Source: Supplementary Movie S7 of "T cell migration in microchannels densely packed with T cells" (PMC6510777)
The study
The authors fill PDMS microchannels (4 µm high, about 1.5 mm long, 15 to 80 µm wide, coated with ICAM-1) with activated mouse DO11.10 T cells at high density, and measure how channel width and medium tonicity affect their movement.

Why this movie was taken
It is part of the tonicity experiment, in a 60 µm wide channel. The medium was made hypotonic (culture medium mixed 1:1 with deionised water, about 140 instead of 280 mOsmol) for 1.5 h before imaging. Grey is fluorescence of the dye DiI, which labels the cells unevenly in speckles, so not every cell is equally visible although the channel is packed. Red arrows are local velocity vectors computed from the images by particle image velocimetry; they are not part of the fluorescence. Single panel; the channel appears to run left to right (inferred from the scale). Widefield imaging, one frame per 15 s; the clock (mm:ss) runs from 00:00 to 05:00. Scale bar 15 µm.

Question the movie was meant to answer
How do densely packed T cells move in a wide channel in hypotonic medium, and does the movement depend on position across the channel?

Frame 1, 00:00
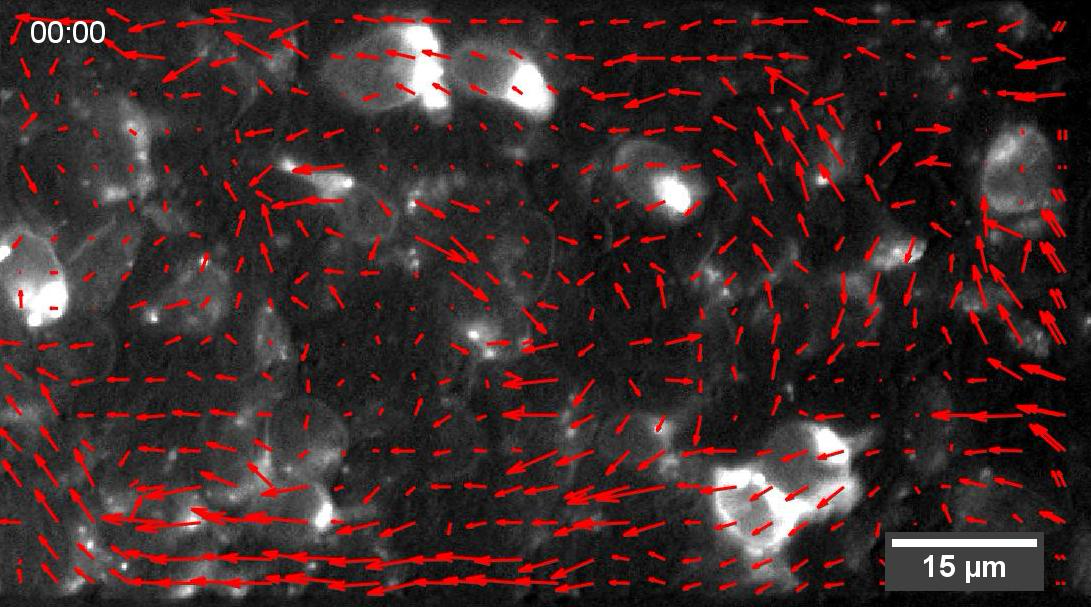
Activated T cells are packed into a channel only 4 µm high, so they are flattened into roughly a single layer and must crawl past or along with their neighbours. T cells normally migrate as single amoeboid cells: actin polymerisation pushes the front, LFA-1 grips ICAM-1 on the walls, and myosin contraction pulls in the rear, without the stable junctions that couple epithelial sheets. Any coordination here therefore probably comes from crowding and wall guidance. Halving the osmolarity draws water into the cells; lymphocytes can then shed ions and recover volume, so after 1.5 h they may be only partly swollen, perhaps with altered membrane tension and cortex. The experiment asks how such cells move across a wide channel.

Already, position seems to matter. Cells along both side walls move largely parallel to the channel and toward the same end, whereas velocities in the middle are mostly shorter and turn in many directions, with local swirls. Two cells beside one wall carry their brightest DiI at the pole facing away from that motion, probably membrane and vesicles gathered in a trailing uropod. The dark gaps are probably weakly labelled cells rather than empty space. One velocity map cannot show whether this pattern persists.

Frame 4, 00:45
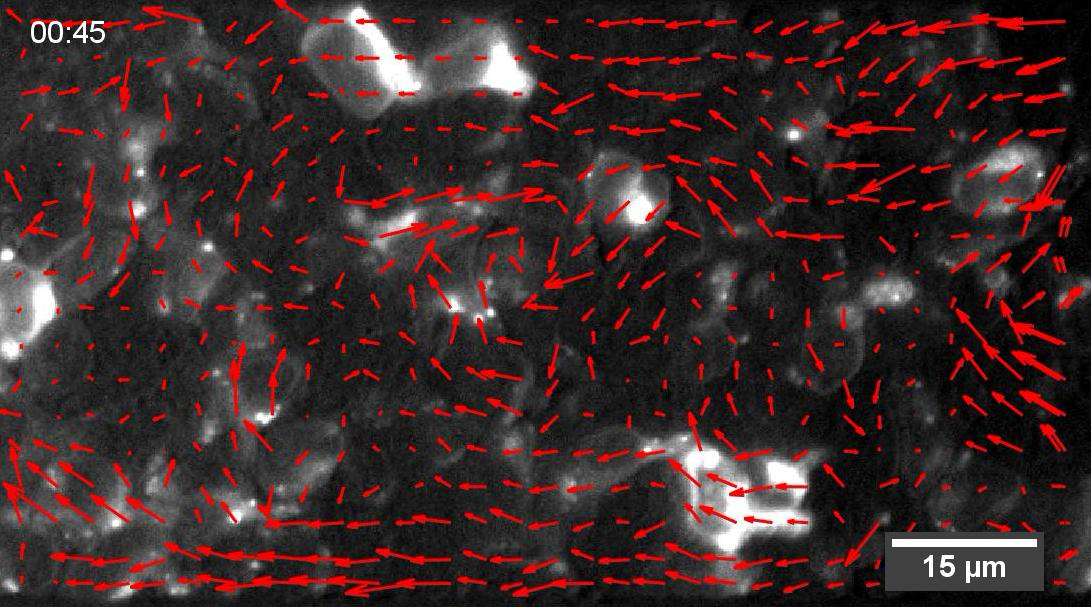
The wall-side cells keep advancing toward the same end, so the directional bias seen in the first map persists, at least over 45 s. The bright pair along one wall moves about 2 to 4 µm, and the pair near the opposite wall about 3 to 5 µm. Their DiI-rich poles stay at the rear, supporting the uropod reading. In the second pair the rear advances further than the front, so the pair shortens, probably through rear contraction combined with crowding ahead. Just in front of it, another cell becomes elongated and trails a thin tail.

The middle remains mixed. One speckled, elongated cell slides several micrometres against the wall stream and another moves sideways. A bright central cell instead travels about 4 µm, mainly with the stream and as fast as the wall cells, so central cells are not simply slower. Neighbours thus pass in different directions without stable coupling. Hypotonicity has not stopped crawling, but without an isotonic comparison its effect cannot be judged.

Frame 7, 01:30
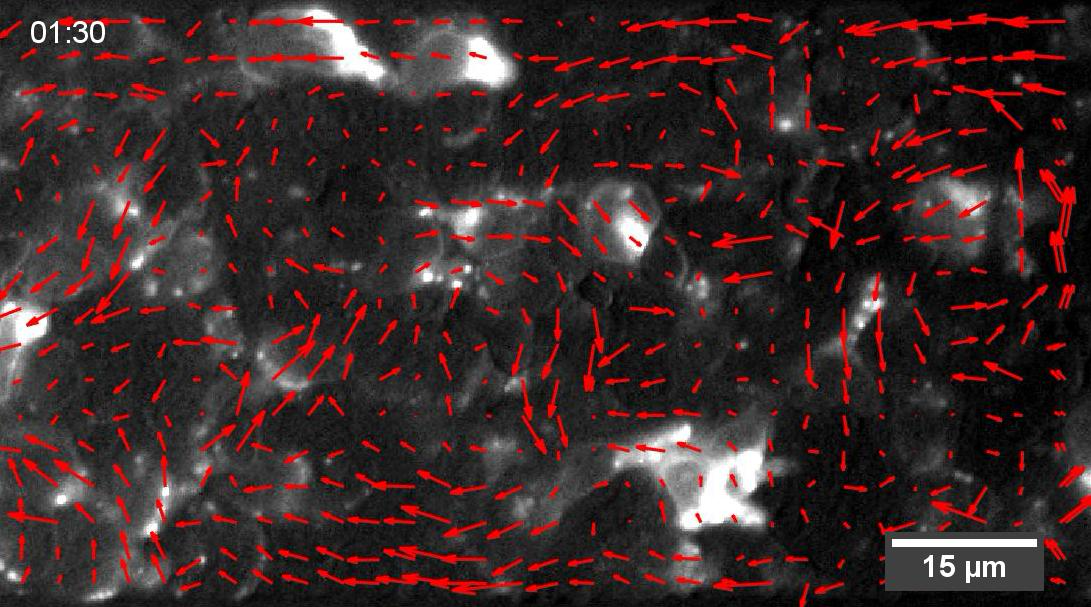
The wall streams persist, but they advance unevenly, as expected if each cell crawls for itself within a crowd. Beside one wall, the leading bright T cell extends its faint front about 6 to 8 µm while its DiI-rich rear follows by only about 4 µm. The cell lengthens and narrows against the wall, probably because protrusion temporarily outpaces rear retraction. The pair near the opposite wall closes up its rear by about 4 µm, while the side of its front facing the centre pushes out along the tail of the cell ahead. Further ahead along that wall, several velocities turn inward, so the stream can be locally diverted.

In the middle, one cell turns across the channel: its speckled rear narrows into a tail behind a faint, rounded body, consistent with a uropod being drawn through a tight gap. The elongated counter-moving cell continues against the stream, while the bright cell near it loses its along-channel motion and drifts only about 2 µm, mostly across the channel. Central cells therefore remain motile without sharing a direction.

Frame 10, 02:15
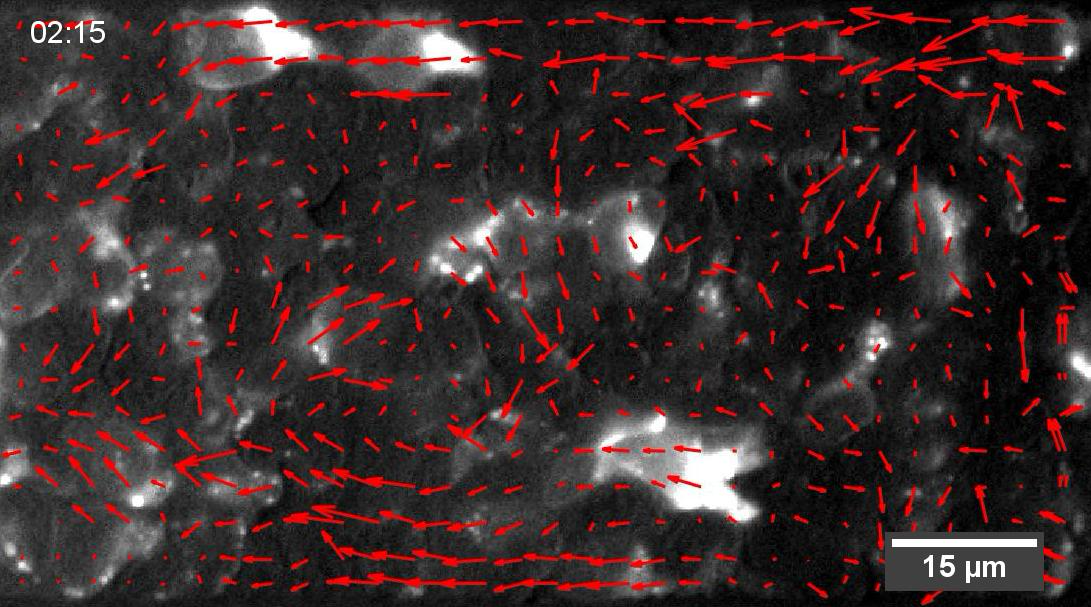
The leading wall cell completes the crawling step it had begun: its DiI-rich rear now catches up, advancing about 7 µm while its front gains about 5 µm, so actomyosin contraction is probably releasing and retracting the uropod. The cell behind moves only a little over half as far and a gap opens between them. The two therefore move independently rather than as a cohesive train. Another cell follows them in along the same wall, its brightest pole also trailing. Near the opposite wall the bright pair moves only about 2 µm and lengthens slightly as its front spreads forward a little faster than its rear.

Central cells stay motile but take less productive paths. The turning cell draws its speckled uropod about 4 µm across the channel into a compact knob, then nearly pauses. Next to it, a broad cell narrows and stretches across the channel. The counter-moving cell now reaches its almost stationary bright neighbour, and the velocities there turn sideways, suggesting that head-on crowding blocks or deflects migration. The walls may reduce such conflicts by limiting the available directions.

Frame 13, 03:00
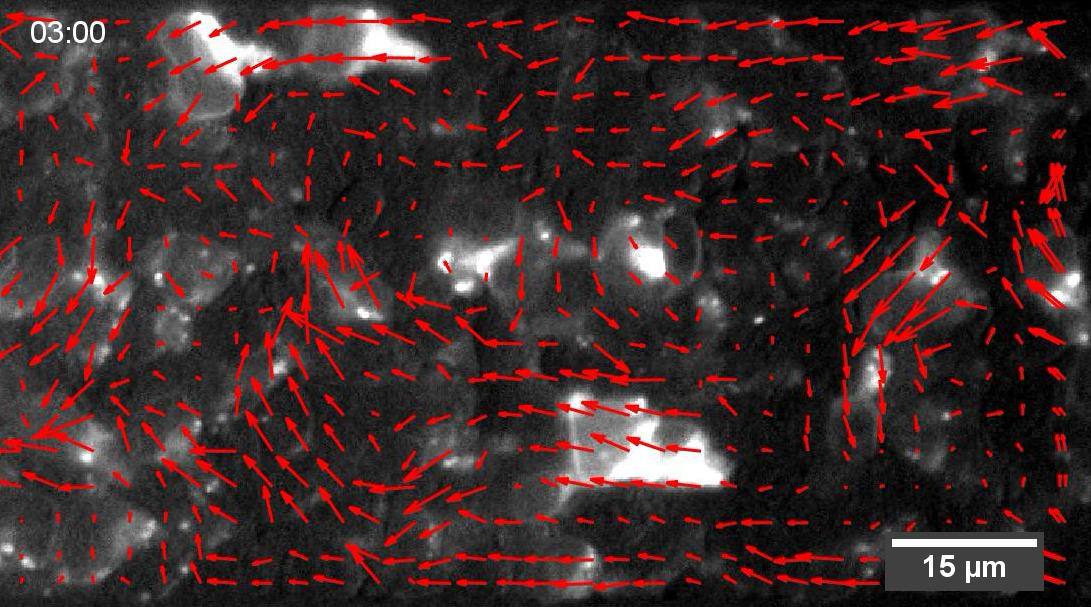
The wall streams persist, but T cells can begin to leave them, so a side wall seems to guide cells without trapping them. Beside one wall, the leading cell's DiI-rich rear advances about 6 µm while its front gains less than half as much; its faint body rounds up and swings inward, perhaps because cells ahead block it. The follower advances just as far, so the gap between them at first persists and then starts to narrow as the leader slows. Near the opposite wall, the bright pair moves about 3 µm along the channel while drifting about 2 µm inward, and its front spreads into a broad, straight edge, probably pressed against a neighbour. Ahead of it, many velocities turn toward the centre and a speckled cell moves inward, although cells closest to the wall still follow it.

Central cells still choose different paths. The turning cell resumes its crossing, and the broad cell behind it narrows at the rear and heads obliquely the same way. Another reorients, its speckles now trailing behind a new heading, while the formerly counter-moving cell stalls against its bright neighbour.

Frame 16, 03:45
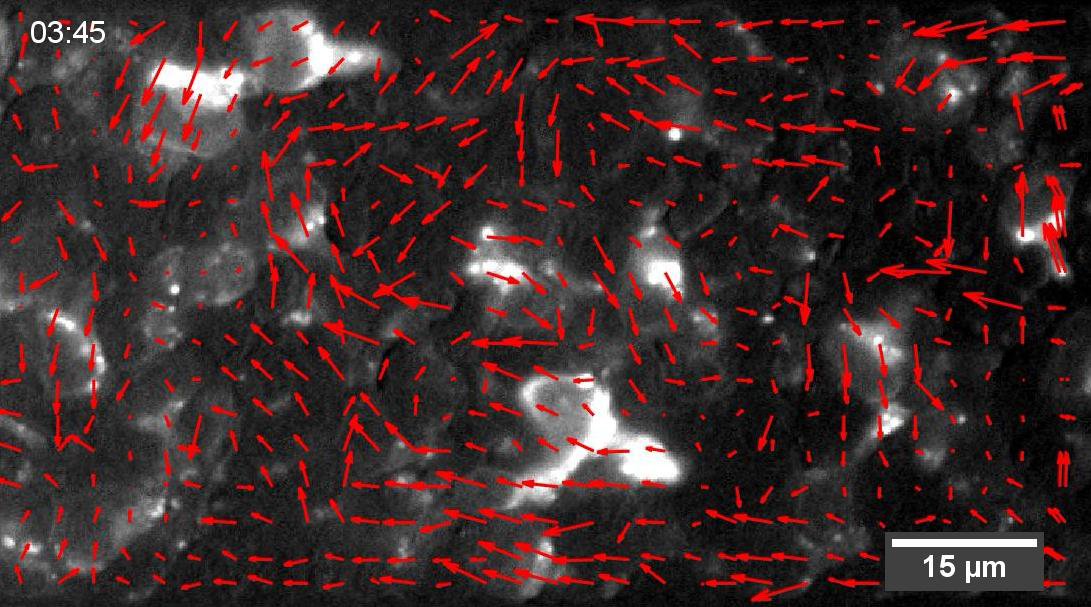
Streaming along one wall now breaks down locally, showing that wall guidance can be lost within a minute. The leading T cell turns inward: its faint body moves about 4 µm toward the centre and its DiI-rich rear swings behind it, consistent with the front repolarising before the uropod follows. The follower still advances about 5 µm along the wall and closes in, rounding up but keeping a tapered tail. In a patch just behind it velocities slow, turn inward or even reverse, while farther back the wall stream still runs at about 5 µm/min.

The opposite wall still carries its stream. Just inside it, the bright pair advances about 5 µm as its straight front gives way to a rounded lobe angled inward and a bright arm reaching toward the wall. Probably the cells are separating, or one is extending around an unlabelled neighbour.

In the middle, the turning cell's faint body crosses rapidly, about 9 µm, but its uropod follows by only about 5 µm, stretching a thin tail, and the broad cell comes in close behind. Other speckled cells cross in the opposite direction. The stalled counter-moving cell compacts and edges forward about 2 µm, so its block was only temporary.

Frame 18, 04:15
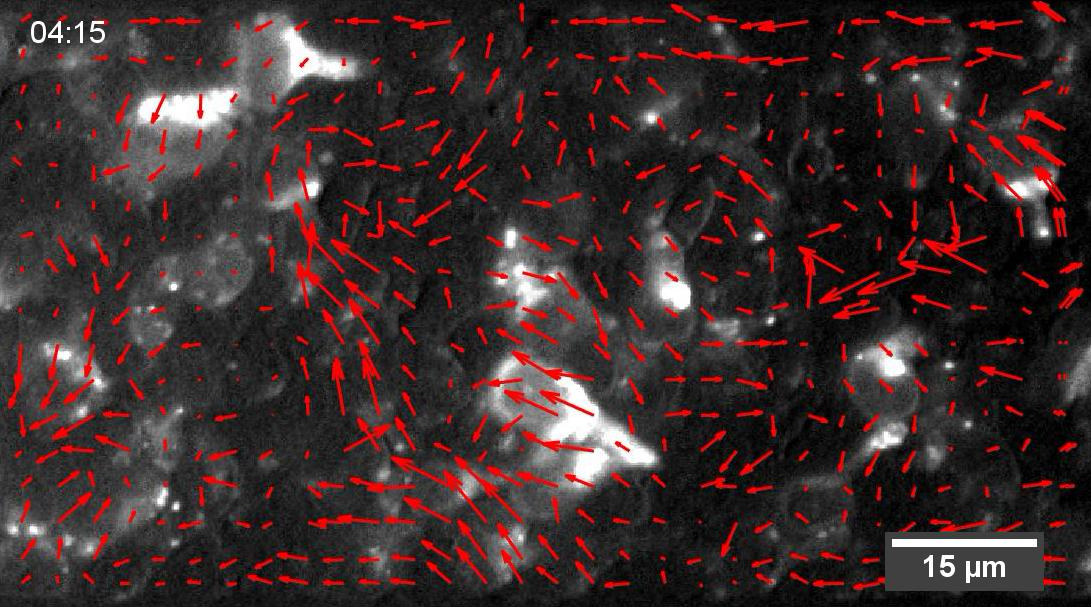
The bright pair near one wall now resolves into two separately polarised T cells, which favours the separation reading in the last note. The inner cell, nearer the centre, advances its rounded lobe about 3 to 4 µm, obliquely inward, while trailing a thin tail. The outer one shows its own faint body ahead of a compact DiI-rich rear, as expected of crawlers without lasting adhesion. The stream ahead of them bends strongly toward the centre, so this wall probably begins to lose cells too, perhaps because crowding there diverts their fronts.

Along the opposite wall, the velocities closest to the wall again point along the channel. The patch just behind the follower is still slow, so the local breakdown is only partly repaired. The inward-turned leader advances only about 2 to 3 µm, its DiI-rich rear flattening into a band. Behind it the follower's rear keeps coming while its body stretches across the channel, probably squeezed against the leader.

In the middle, the once-stalled cell edges on against the stream. A cell crossing toward the wall, its tail trailing, moves about 4 to 5 µm, and velocities around it begin to align with the wall stream, a hint that cells can join it as well as leave it.

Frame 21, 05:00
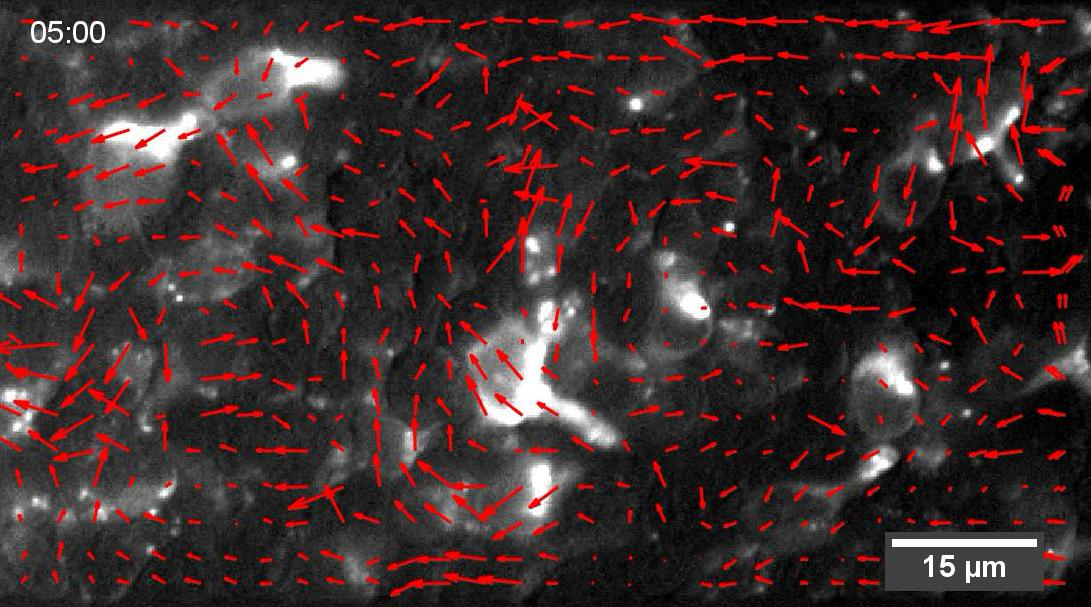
The T cells of the separating pair now go different ways, so contact at the start did not bind them. The inner cell's front gains only about 2 µm while its DiI-rich tail shortens, its tip advancing about 4 µm, probably by rear contraction. The compact-rear cell moves about 5 µm along the channel and slightly back toward the wall, opening a gap. Ahead of them, a speckled cell first follows the stream and then turns inward, covering about 7 µm, while velocities beside the wall still run along it.

Along the opposite wall, the leader swings back to an oblique, down-channel course. Its follower's body stretches toward it, although the follower's DiI-rich rear, which had been advancing steadily, hardly moves, perhaps because the leader blocks its way. The speckled cell that had moved against the stream narrows into a string as it squeezes up to the lobed cell.

Over five minutes, directional bias is clearest at the walls, yet it leaks inward; the centre stays motile but mixed. That fits guidance by walls and crowding, but hypotonicity's contribution needs the isotonic comparison.

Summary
Activated T cells in this flattened, crowded layer migrate as separately polarised amoeboid crawlers, with walls and neighbours shaping their routes. DiI-rich poles trail, probably as uropods. From 00:00, cells beside both walls mostly stream toward the same end, while central cells follow mixed headings. The wall-side leader advances in steps, its front extending by 01:30 and its rear catching up by 02:15, probably through actomyosin contraction. It covers about 27 µm along the channel in five minutes, roughly 5 µm/min. A bright central cell first travels about 4 µm with the stream, then slides back, ending about 11 µm across the channel with little net progress along it. From 03:00 the streams leak inward: the leader turns toward the centre by 03:45, then resumes an oblique down-channel course by 05:00. The pair near the opposite wall moves inward and resolves into two cells by 04:15, then separates further. Guidance is thus persistent on average but reversible, without stable cell coupling.

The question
Partly answered. Position matters, mainly for direction. Averaged over the movie, local velocity along the channel is about 4 to 5 µm/min toward one end beside each wall but below 1 µm/min in the middle, whereas local speeds differ less (about 5 to 6 against 4 µm/min). From 03:45 cells turn inward and streaming fails in patches, so this is a bias rather than fixed lanes. The cells remain motile after 1.5 h in hypotonic medium. In the study's isotonic movie of a 60 µm channel, both walls also carry cells toward a shared end around a centre without net direction, so the wall bias does not need hypotonicity. Cells there move faster, by roughly a third or more, and about equally fast in the middle and at the walls. In its hypotonic 15 µm movie nearly all vectors point one way, as expected if walls set direction. These are single movies with uneven labelling, so effects of tonicity and width remain suggestive.

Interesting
1. Both wall streams share a direction despite the mixed centre between them. A density, pressure or chemical bias could set direction while walls preserve it. Pressure-driven flow in so shallow a channel should be nearly uniform across it and slowest at the walls, which argues against passive drift. A weak flow could still bias crawling, since T cells migrate upstream on ICAM-1 [PMC10651737]. Confidence is moderate. Test with beads or actin-inhibited cells, controlled end pressures and many channels.

2. The leader's front slows and turns inward before its DiI-rich rear swings round (02:30–03:45). Crowding may trigger front repolarisation, with the uropod following. The sequence is fairly clear; its cause is uncertain because many neighbours are dim. Test with actin and uropod reporters, all nuclei labelled, and myosin inhibition.

3. Cells still narrow into tails or strings to pass neighbours (clearest at 05:00). They may have recovered volume, as mouse thymocytes do within about 18 min of a milder hypotonic shock [PMC3257120], or retained spare membrane and a flexible cortex. Deformability is visible; the mechanism is a guess. Test with single-cell volume and membrane-tension measurements after the shift, blocking volume-regulated anion channels.

